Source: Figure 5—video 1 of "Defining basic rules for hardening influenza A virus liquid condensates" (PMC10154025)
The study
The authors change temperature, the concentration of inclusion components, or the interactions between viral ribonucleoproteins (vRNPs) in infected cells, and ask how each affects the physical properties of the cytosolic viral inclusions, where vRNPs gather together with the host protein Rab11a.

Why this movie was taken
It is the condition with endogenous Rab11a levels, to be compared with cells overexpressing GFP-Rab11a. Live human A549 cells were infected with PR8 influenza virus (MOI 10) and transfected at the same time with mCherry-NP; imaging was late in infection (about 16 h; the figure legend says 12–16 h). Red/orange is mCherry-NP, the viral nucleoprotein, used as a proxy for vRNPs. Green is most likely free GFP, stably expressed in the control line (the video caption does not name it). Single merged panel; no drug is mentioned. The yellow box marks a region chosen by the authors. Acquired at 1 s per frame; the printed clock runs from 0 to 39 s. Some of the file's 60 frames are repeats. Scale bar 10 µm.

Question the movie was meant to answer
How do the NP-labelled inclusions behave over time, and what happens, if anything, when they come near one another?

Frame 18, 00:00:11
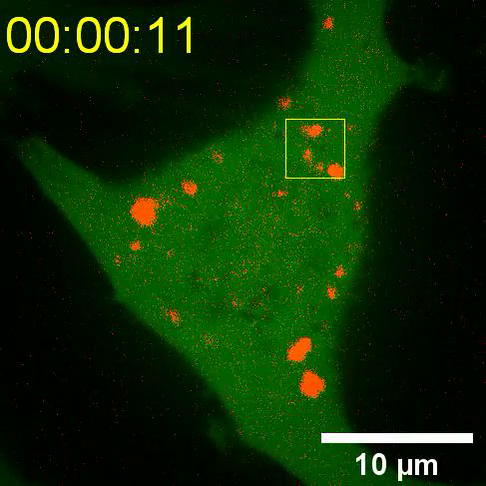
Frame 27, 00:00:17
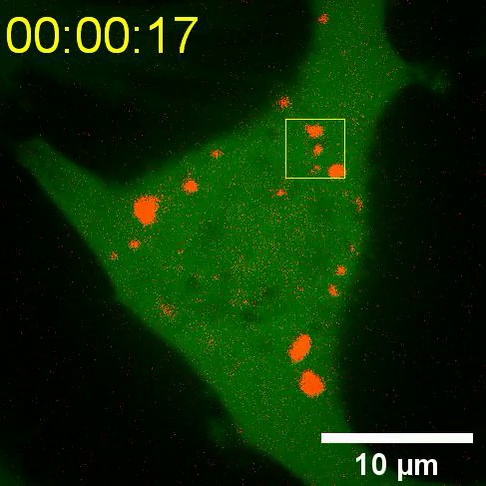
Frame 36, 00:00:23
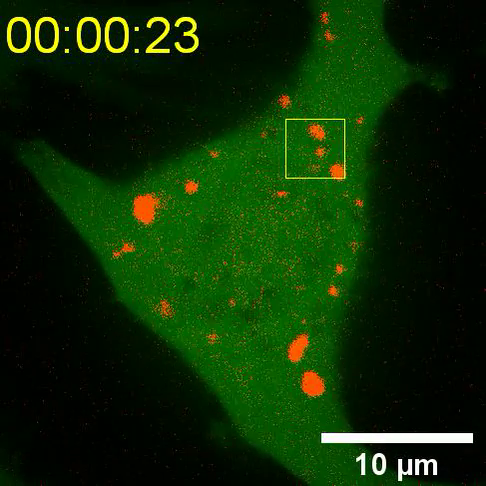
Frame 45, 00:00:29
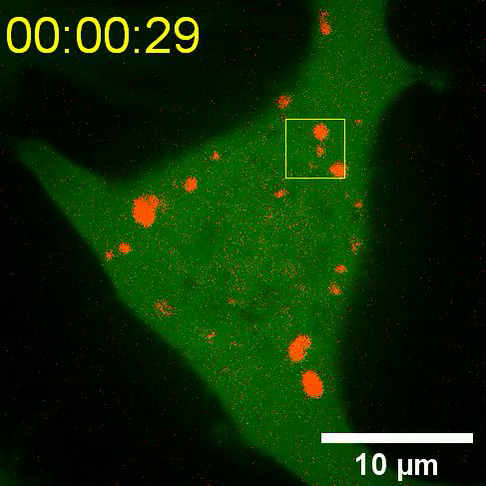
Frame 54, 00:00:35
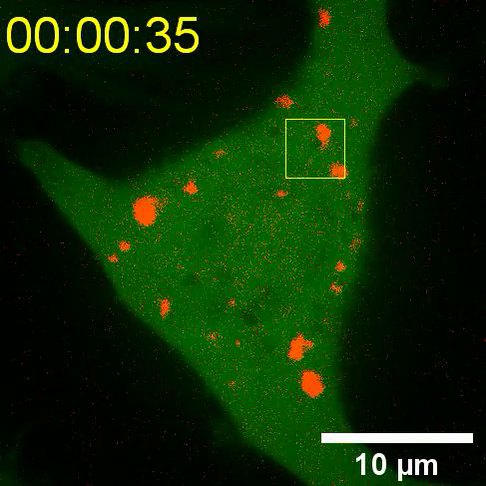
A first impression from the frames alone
One inclusion splits and its daughter joins a different inclusion (fission-fusion relay). Seen: the lower boxed inclusion stretches into a bent strand and divides at about 9-13 s. Its upper daughter compacts, bridges to the upper inclusion at about 32 s, and the pair is nearly round by 39 s. Known: inclusions hold vRNPs of several segments, and fusion and fission have been reported before. Inference: chained together within about 30 s, the two events would pass vRNPs between bodies without release into the cytosol, which could mix segments. The movie does not show which segments are present or that material mixes.

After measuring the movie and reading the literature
Flu inclusion splits; one piece joins its neighbour
In one event in one infected cell, a viral droplet stretches and splits, one piece appears to merge with a neighbouring droplet about 20 seconds later and the other fades from view; the authors' own figure already marks this split and this merger with arrows.

What cannot be tested comes first: this movie is one 2D view of one event, so mixing of contents, segment identity and frequency are all open.

Influenza A inclusions are membrane-free gatherings of viral ribonucleoproteins (vRNPs) known to behave as liquids. The first reader noticed that one boxed inclusion splits and a piece joins another, and proposed a relay that could mix genome segments.

The event is in the pixels. After removing repeats, 40 time points remain, with drift below 1 px and little bleaching. The lower inclusion stretches to an aspect ratio of about 2, bends and separates at 10-11 s, its signal kept across the split. The upper piece rounds and stays separate for some 17 s, apart from one touch at 22 s. It then bridges to the upper inclusion at about 30-32 s, and the dark gap has gone by 36 s. The joined outline goes from about 2.5 to 1.2, and its final area is near that expected of two coalesced spheres.

Some measurements go against a clean fusion. Only the last frame is nearly round; the highest threshold shows no steady relaxation; the last frame's summed signal is 14% low; clipping doubles. The nucleozin pair also dips to 1.4 before elongating again. The other daughter fades by about 80% with no gain in its neighbour; it returns slightly at the end, which favours a focus change. 'Without release into the cytosol' is therefore unsupported.

Across the five other movies, boxed regions only, fusion appears in 3, fission in 1 and the chained sequence in 0. The relay is thus 1 of 6 movies, and one event.

I judge fission followed by coalescence the best reading, at about 75%. The main rival is overlap or sticking without mixing; published 3D tracking found transient colocalisation commoner than fusion.

The source paper already shows this event. Figure 5A's top row is this region at 0, 11, 25, 32 and 39 s, with blue fission arrows and then yellow fusion arrows, and the video caption names both. Earlier work by the same group describes fission, fusion, rounding and 'constant exchange of material', and a later paper suggests that these events likely promote vRNP exchange and genome assembly. Nothing observational is left as new. What remains is a name for the sequence and an untested question, whether such packets change segment composition, which would need segment labels and photoconversion in 3D. Interest is low.

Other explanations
1) The daughter lies above or below the upper inclusion, or sticks without mixing (about 23%). For: single view; the movie ends at 39 s; the touch at 22 s parted; nucleozin contact dips to 1.4 and re-opens to 2.2; published 3D tracking finds transient colocalisation commoner than fusion. Against: graded neck, and an area above that of the upper body alone. Conserved signal does not discriminate, since overlap also adds.
2) The 'parent' was two or more touching bodies coming apart (about 25%; concerns the split only and can hold together with the join). For: aspect ratio 1.5 at 0 s and uneven while stretching. Against: the bent strand forms progressively.
3) Artefact of repeats, drift, bleaching or display (about 2%): excluded by checks, apart from clipping.
4) Lower piece: out of the focal plane (favoured by its slight return at 38-39 s), dispersed, or joined to the corner inclusion (touch at 10 s, no gain). Not resolved.

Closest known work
Nearest: PMC10154025 (source, opened): the same event, drawn as fission then fusion. Nothing observational is left as new; only the word 'relay' and the untested mixing idea.
PMC6456594 (opened): same group, 2019; many fusion and fission events, rounding afterwards, 'constant exchange of material'; the model has inclusions travelling before and after fusion/fission. The passages read do not follow one daughter into a second inclusion.
PMC10695400 (opened): the endoplasmic reticulum facilitates fusion/fission 'to likely promote the exchange of vRNPs' and genome assembly; essentially the first reader's inference, with a Rab11a label.
PMC8136845 (opened): coalescence and splitting-off of vRNP puncta, 20 s intervals; cites the proposal that assembly occurs through exchange between inclusions.
PMC3946384 (opened): 3D tracking of PA-GFP foci; fusion 9% (MDCK) and 16% (A549), transient colocalisation 69% and 88%, as worded there.
PMC3649991 (not opened; search result only): asks where different segments meet in the cytoplasm.

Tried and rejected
Signal conservation as proof of fusion: rejected, because overlap also adds, clipped pixels double and the last frame is 14% low. The exponential fit (about 3.5 s) is not relied on: nine points, one event, assumed end value of 1.1, one threshold. Nucleozin as a clean negative: rejected, its ratio dips to 1.4; only the lack of lasting rounding is used. The first aspect-ratio run on the other movies included drawn box lines and was discarded, corrected in a check. Lower piece feeding the corner inclusion: no gain found. Bleaching as the cause of its fading: rejected, whole-cell signal flat.

